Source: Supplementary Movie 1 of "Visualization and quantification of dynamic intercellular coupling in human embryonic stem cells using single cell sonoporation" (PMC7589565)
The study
The authors culture human embryonic stem cells (line H9) on Geltrex-coated glass-bottom dishes and attach RGD-coated microbubbles to the cell surface. A single short ultrasound pulse (1.25 MHz, about 8 µs, 0.4 MPa) makes an attached bubble cavitate and opens a brief pore in the membrane of that cell (sonoporation). They use this to study communication between cells.

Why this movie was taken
It is a basic demonstration of the method with a cell carrying an attached microbubble. The medium contains propidium iodide (PI, 668 Da, 100 µM), which does not cross intact membranes and fluoresces once it meets nucleic acids inside a cell. Single greyscale panel of PI fluorescence (excitation 538 nm, emission 610 nm), widefield, 20x objective, 117 frames of 512 by 512 pixels. No clock or scale bar is visible in the frames supplied; the frame interval and the frame of the pulse are not given for this movie. Bubbles and unlabelled cells are shown only in separate bright-field images.

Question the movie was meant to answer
Where does PI fluorescence appear in the field around the time of the ultrasound pulse, and how does it change over time?

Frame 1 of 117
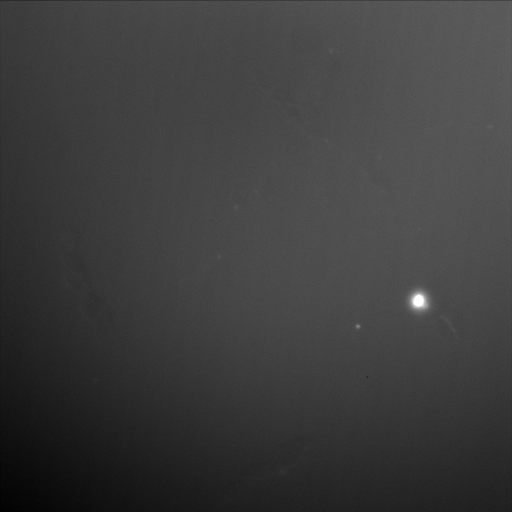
Human embryonic stem cells usually grow on Geltrex as compact colonies, but faint outlines here show a small, branched cluster of perhaps a dozen elongated cells linked by narrow processes, with two other cell groups well apart across open substrate. Each cell is sealed by a lipid bilayer that keeps out propidium iodide, a charged dye. RGD-coated microbubbles are tethered to the surface of some cells, presumably through integrins, which bind RGD. A pulse of about 8 µs should make such a bubble cavitate and tear a small pore. PI would then enter down its concentration gradient, bind RNA and DNA, and become much brighter, so its signal reports where a membrane has opened. In other sonoporated cells, small pores close within about a minute and large ones can stay open for half an hour [PMC9569453]; resealing, which needs calcium, would end uptake.

At this point the outlined cells appear intact: they show no nuclear or cytoplasmic PI above the diffuse haze, which probably comes from unbound dye in the medium under uneven illumination. The one intense, compact, rounded signal, away from the cluster, is probably the condensed nucleus of a dead or dying cell; the small spot near it may be debris. If the pulse has not yet been fired, as this quiet field suggests, that bright body reflects earlier damage, and the unstained cluster gives a baseline for new entry.

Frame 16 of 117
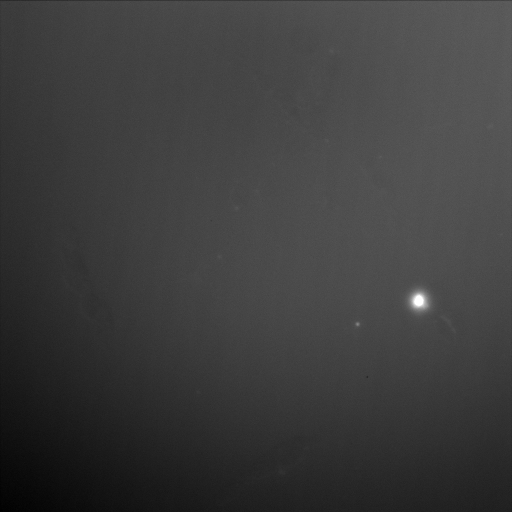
The cells are still keeping propidium iodide out: through frame 16 no new nucleus or cytoplasm lights up anywhere in the field, and the faint flecks elsewhere vary no more than neighbouring frames do. With 100 µM dye outside, even a modest lasting leak should gradually stain RNA and DNA, so this steady baseline argues that any bubbles tethered here are not by themselves opening membranes enough to detect. Most likely the pulse has not yet been fired, although a pulse that opened no detectable pore would look the same.

The bright body stays in place but is fading slightly: its saturated core has shrunk by about a fifth since frame 1. That fits an already permeable, dead nucleus whose binding sites are largely filled and whose bound PI slowly bleaches, although a slight focus change could contribute. It gives no sign of taking up more dye.

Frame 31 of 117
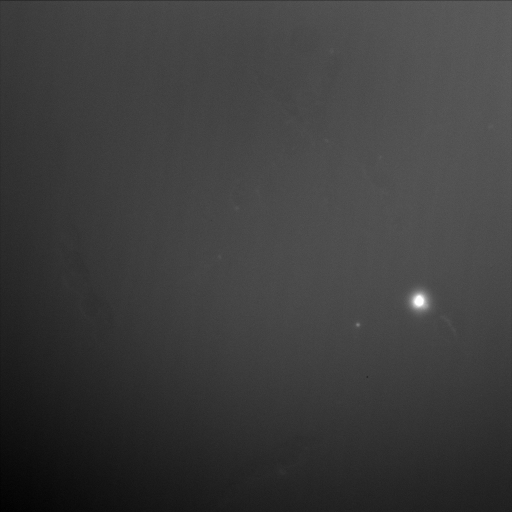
The cells still hold propidium iodide out: no nucleus or cytoplasm gains signal through frame 31, and the faint contours of dye-excluding cells stay as weak as before. Each sampled frame matches its neighbours, so there is no sign of a brief uptake that began and was cut short by resealing. PI that had reached RNA or DNA would be expected to stay bound and bright for some time after a pore closed. The simplest reading remains that the pulse has not yet been fired, and the longer baseline makes spontaneous leakage less likely as a source of any later rise.

The presumed dead nucleus keeps fading slowly, as bleaching of a fixed amount of bound dye would predict. The small spot near it shifts slightly back and forth while that nucleus stays put, which fits a loosely held fragment of stained debris better than the nucleus of a spread, adherent cell.

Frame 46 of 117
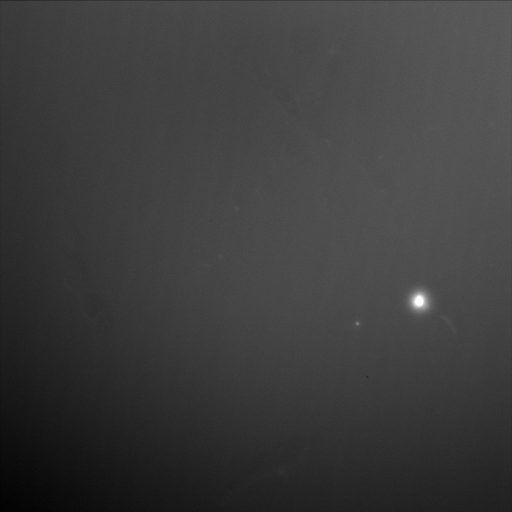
The cells did not visibly change: through frame 46 no nucleus or cytoplasm takes up propidium iodide, so there is still no sign that a pulse has opened a membrane. The faint outlines and flecks vary only as much as they do between neighbouring frames.

The area around the presumed dead nucleus also stays dark, apart from the faint curved strand and the loose spot that were already there. Human embryonic stem cells, including line H9, are known to couple through gap junctions [PMC3699729], which pass molecules up to about 1 kDa, so a permeable cell that was still connected could in principle leak PI into its neighbours. No other cell outline can be seen touching this body, although its glare could hide one, so the lack of stained neighbours says little about coupling. It is most simply an isolated, loosely attached or detached dead cell, whose PI stays bound to its own DNA.

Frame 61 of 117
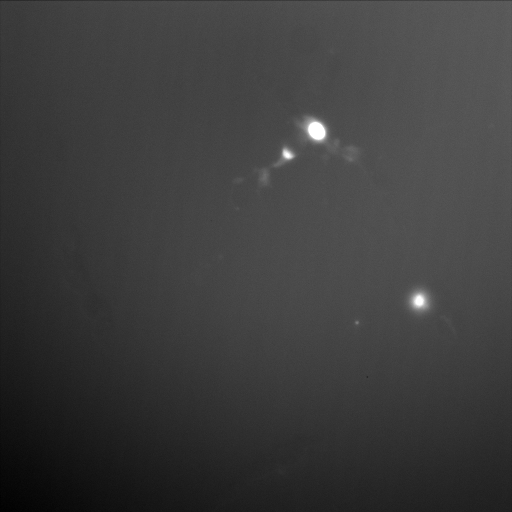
Membranes in the cluster have now opened, and propidium iodide has flooded in, most likely because the pulse made attached bubbles cavitate. Nothing new is present at frame 59. At frame 60 PI already saturates part of one nucleus, filling it from the end facing the arm that points toward the dead body, and by frame 61 the whole oval is full. Such abrupt entry fits a sudden pore rather than a slow leak, and supports reading the earlier frames as a pre-pulse baseline. The unknown frame interval prevents a rate estimate.

In the same frame 60 dye also appears in a neighbouring cell, in its far tail and the near corner of its nucleus, and faintly in the next cell along, while the cytoplasm between the two nuclei is still nearly unstained. This second site therefore does not look fed by the first nucleus; a second pore at or near that tail is the simpler guess, although fast passage along an unresolved process is possible. From each site PI then reaches the adjoining cytoplasm by frame 61, on both sides of the pair. PI is small enough for gap junctions, so it may be crossing between cells. A small fleck at the first cell's margin, on the side that fills first, can no longer be made out; it could have been a bubble, but glare may hide it. The other cell groups stay dark, so the damage is local. Resealing cannot yet be judged.

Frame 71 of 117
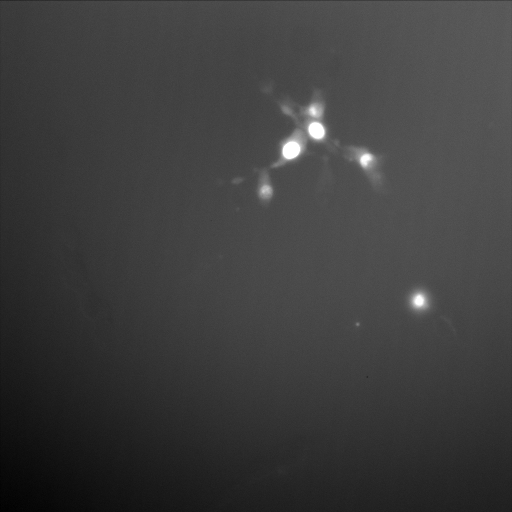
Propidium iodide is now staining a cluster of cells around the first nucleus, in sequence. Beyond the two brightest cells, dye advances outward: the cytoplasm nearest them stains first, then the nuclei and more distant processes. The nucleus at the end opposite the dead body begins to gain dye first, from about frame 62, but fills slowly. The one toward the dead body starts a little later, shows a bright crescent by about frame 66 and overtakes it; the nucleus just beyond the first pair follows nearly in step. From about frame 69 the first trace reaches the nuclei of a further two-cell arm. This order favors passage through cell contacts, probably gap junctions, over spilled nucleic acid. Slow entry through smaller pores in each cell remains possible.

The second cell's nucleus fills into a saturated oval by about frame 65. It fills from the side facing away from the first nucleus, and the cytoplasm between the two brightens later, so this cell was probably porated directly rather than fed by its neighbour.

Nuclei probably brighten most because DNA binds and concentrates PI. Both main nuclei are saturated, so resealing remains hidden; the distant dead body is unchanged over this stretch.

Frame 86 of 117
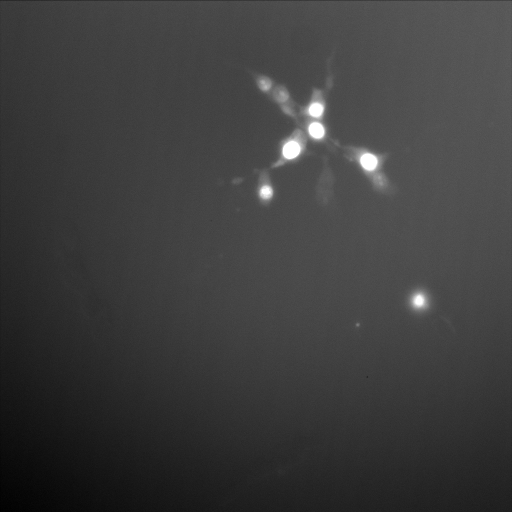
Propidium iodide continues to move outward through the cluster, so either dye is still entering or the loaded cells are passing on what they hold. The two nuclei that were only partly stained, one just beyond the first pair and one toward the dead body, fill to saturated ovals by about frame 79. The nucleus at the opposite end brightens more slowly. Fainter nuclei then emerge further out: one beyond the cell near the dead body, and two in the opposite arm, with internal bright spots that are probably nucleoli, whose RNA binds PI. A thin strand above the first pair begins to stain from about frame 77.

This stepwise, graded filling favors relay through gap junctions, though slow leaks in each cell are not excluded. Distance alone does not set the pace: in the two-cell arm both nuclei start together, yet the farther stands out first and stays slightly brighter than the nearer, perhaps because coupling or cell volume differs or a process reaches it by another route. A pale elongated cell beneath the cluster gains only slightly, suggesting weak coupling. The stained cells stay spread rather than rounding up, but their survival and resealing remain undetermined.

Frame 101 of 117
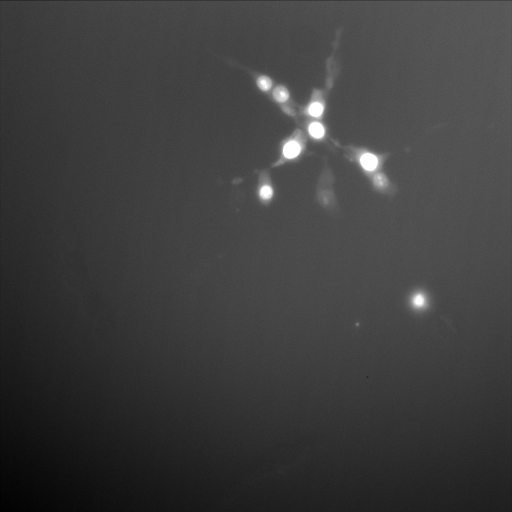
The outer cells keep gaining propidium iodide without slowing, while the inner nuclei are already saturated. Both nuclei in the two-cell arm brighten steadily; the nearer catches up with the farther, and their nucleoli stand out. The outermost cell toward the dead body holds the pace it had before and develops a clear nucleus with bright nucleolar spots. Beyond these cells, dye now reaches a thin process at the tip of the two-cell arm. The strand above the first pair proves to belong to an elongated cell, in which a rounded nucleus is faintly filling.

The pale cell beneath the cluster shows an emerging nucleus at its far end, gaining dye about twice as fast as before, so it is filling late rather than being nearly uncoupled.

The cytoplasm of the first pair stays level while the periphery fills. An open pore would be expected to keep adding dye there, so this fits slowed entry, perhaps after resealing, with stored dye passing outward through gap junctions. Continued entry balanced by outflow would look similar, and the saturated nuclei cannot decide between them. The separate cell groups stay dark, which argues against general leakage.

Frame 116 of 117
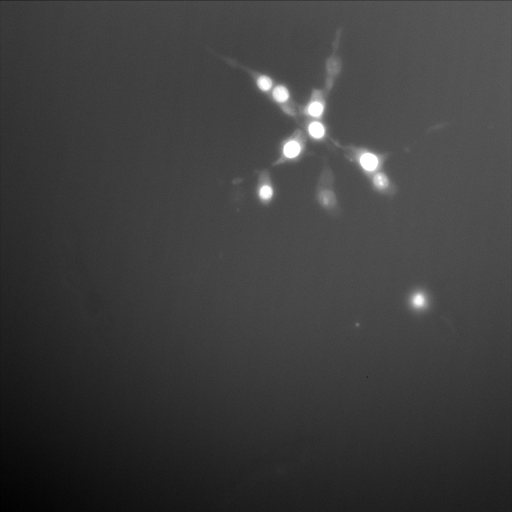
Propidium iodide is still reaching the outer cells near the end of the movie, and their nucleic acids keep capturing it. Both nuclei in the two-cell arm approach saturation, so their nucleoli stand out less. The outermost cell toward the dead body keeps its earlier pace, and the pale cell beneath and the elongated cell above even gain slightly faster than before, the last now with a distinct rounded nucleus. Meanwhile the second cell's cytoplasm, flat until about frame 100, dims by roughly a tenth. That fits little net entry there while its dye moves on or is captured, although bleaching may add to it.

A detached-looking process to the side of the cell toward the dead body also brightens slightly. It may be joined to the cluster by unstained contacts, but separate leakage is possible.

Ten nuclei in the cluster now show PI clearly after one abrupt onset. The separate cell groups, and a faintly outlined cell at the end of the arm toward the dead body, remain unstained, so exposure to the pulse alone was not enough and transfer has limits. The graded, outward order best fits local poration followed by gap-junction transfer, but without a gap-junction blocker or the bubble positions this remains an inference. Stained cells remain spread; saturation still hides nuclear uptake, and survival is unknown.

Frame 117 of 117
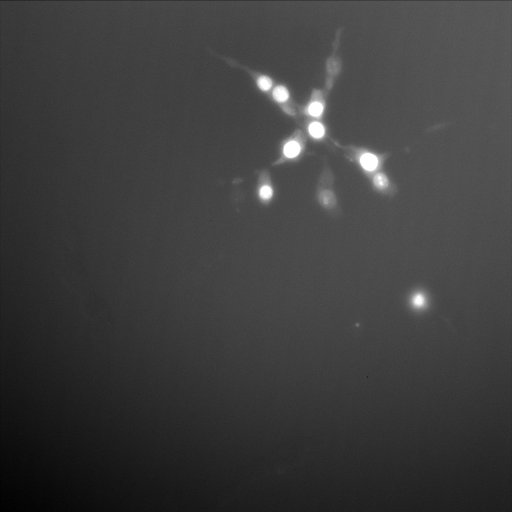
The cells did not visibly change over this single frame: each nucleus holds its propidium iodide, as expected while the dye stays bound to DNA and RNA, and any continuing transfer is too slow to show in one step.

The movie ends with a graded cluster. The inner nuclei are saturated, while the outermost cell toward the dead body, the pale cell beneath and the elongated cell above remain partly filled, so the dye has not equilibrated. A very faint body beside the cell at the opposite end coincides with a cell outline that was there from the start, so it is probably an eleventh cell, lightly stained.

The stained cells are elongated and appear to meet through narrow ends and processes. If gap junctions carried the dye, such small contacts could help explain the slow, uneven relay. Separate slow leaks remain possible, and resealing and survival are untested.

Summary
Human embryonic stem cells normally exclude propidium iodide (PI), a charged dye that brightens on binding RNA and DNA. Here they form a small branched cluster with a few separate groups. Through frame 59 no cell gains PI; the only intense signal is a compact, probably dead nucleus present from frame 1, which slowly fades. At frame 60 PI abruptly enters at what look like two separate sites: one nucleus, and the far tail and nuclear corner of its neighbour, with almost unstained cytoplasm between them. Both nuclei are saturated by about frame 65. Cytoplasm and nuclei of surrounding cells then fill in a graded, mostly outward order: inner neighbours by about frame 79, the two-cell arm close to saturation by frame 116, and the outermost, pale and elongated cells still filling at the end. Ten cluster nuclei end up clearly stained, and an eleventh faintly. Local poration, probably of two cells, followed by transfer through gap junctions is the best-fitting inference. Because the dead nucleus and background fade slightly, brighter illumination cannot explain the cluster's gains.

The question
PI appears in one local cluster with a sudden onset at frame 60, then spreads through connected-looking cells until the end. Most of the rest of the field is open substrate, but two separate cell groups there stay unstained and act as an internal control. Frames 31, 60, 61, 71, 101 and 117 show the baseline, onset and spread. The movie answers where and in what order PI appears clearly. It answers the timing around the pulse only partly: the pulse frame and frame interval are not given, so the onset merely suggests when the pulse fired. The movie's legend describes single-cell loading and transfer through gap junctions; the outward order fits transfer, but the two sites in the first stained frame leave open whether one cell or two were porated. It does not clearly show the bubbles, prove gap-junction transfer, or test resealing and survival.

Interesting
First, transfer is uneven. The pale cell beneath the cluster fills late despite lying close to the first pair; the farther nucleus of the two-cell arm starts with the nearer one and leads it slightly; and an outlined cell at the end of the arm toward the dead body never stains. Coupling, contact size or cell volume may differ; the late filling is clear, the cause uncertain. Compare connexin staining, dye transfer with a gap-junction blocker, and photobleaching recovery.

Second, late-filling nuclei show bright internal spots, probably nucleoli, whose RNA may capture PI strongly. They fade from view in nuclei nearing saturation, but in the unsaturated outermost nucleus they keep about the same contrast (roughly a third brighter than the rest) from frame 101 to 116. The loss is therefore mainly a limit of the recording, not a redistribution of dye. I am moderately sure; a nucleolar marker, RNase controls and unsaturated exposures would test it.

Third, the first pair's cytoplasm plateaus by about frame 72, and the second cell's dims by about a tenth after frame 100, while outer cells keep gaining dye at an undiminished pace. The wounded cells may have resealed while redistributing their dye, but balanced entry and outflow, with some bleaching, fits too. Confidence is low. Add a second impermeant dye after the pulse to detect open pores, and follow calcium and survival for hours.

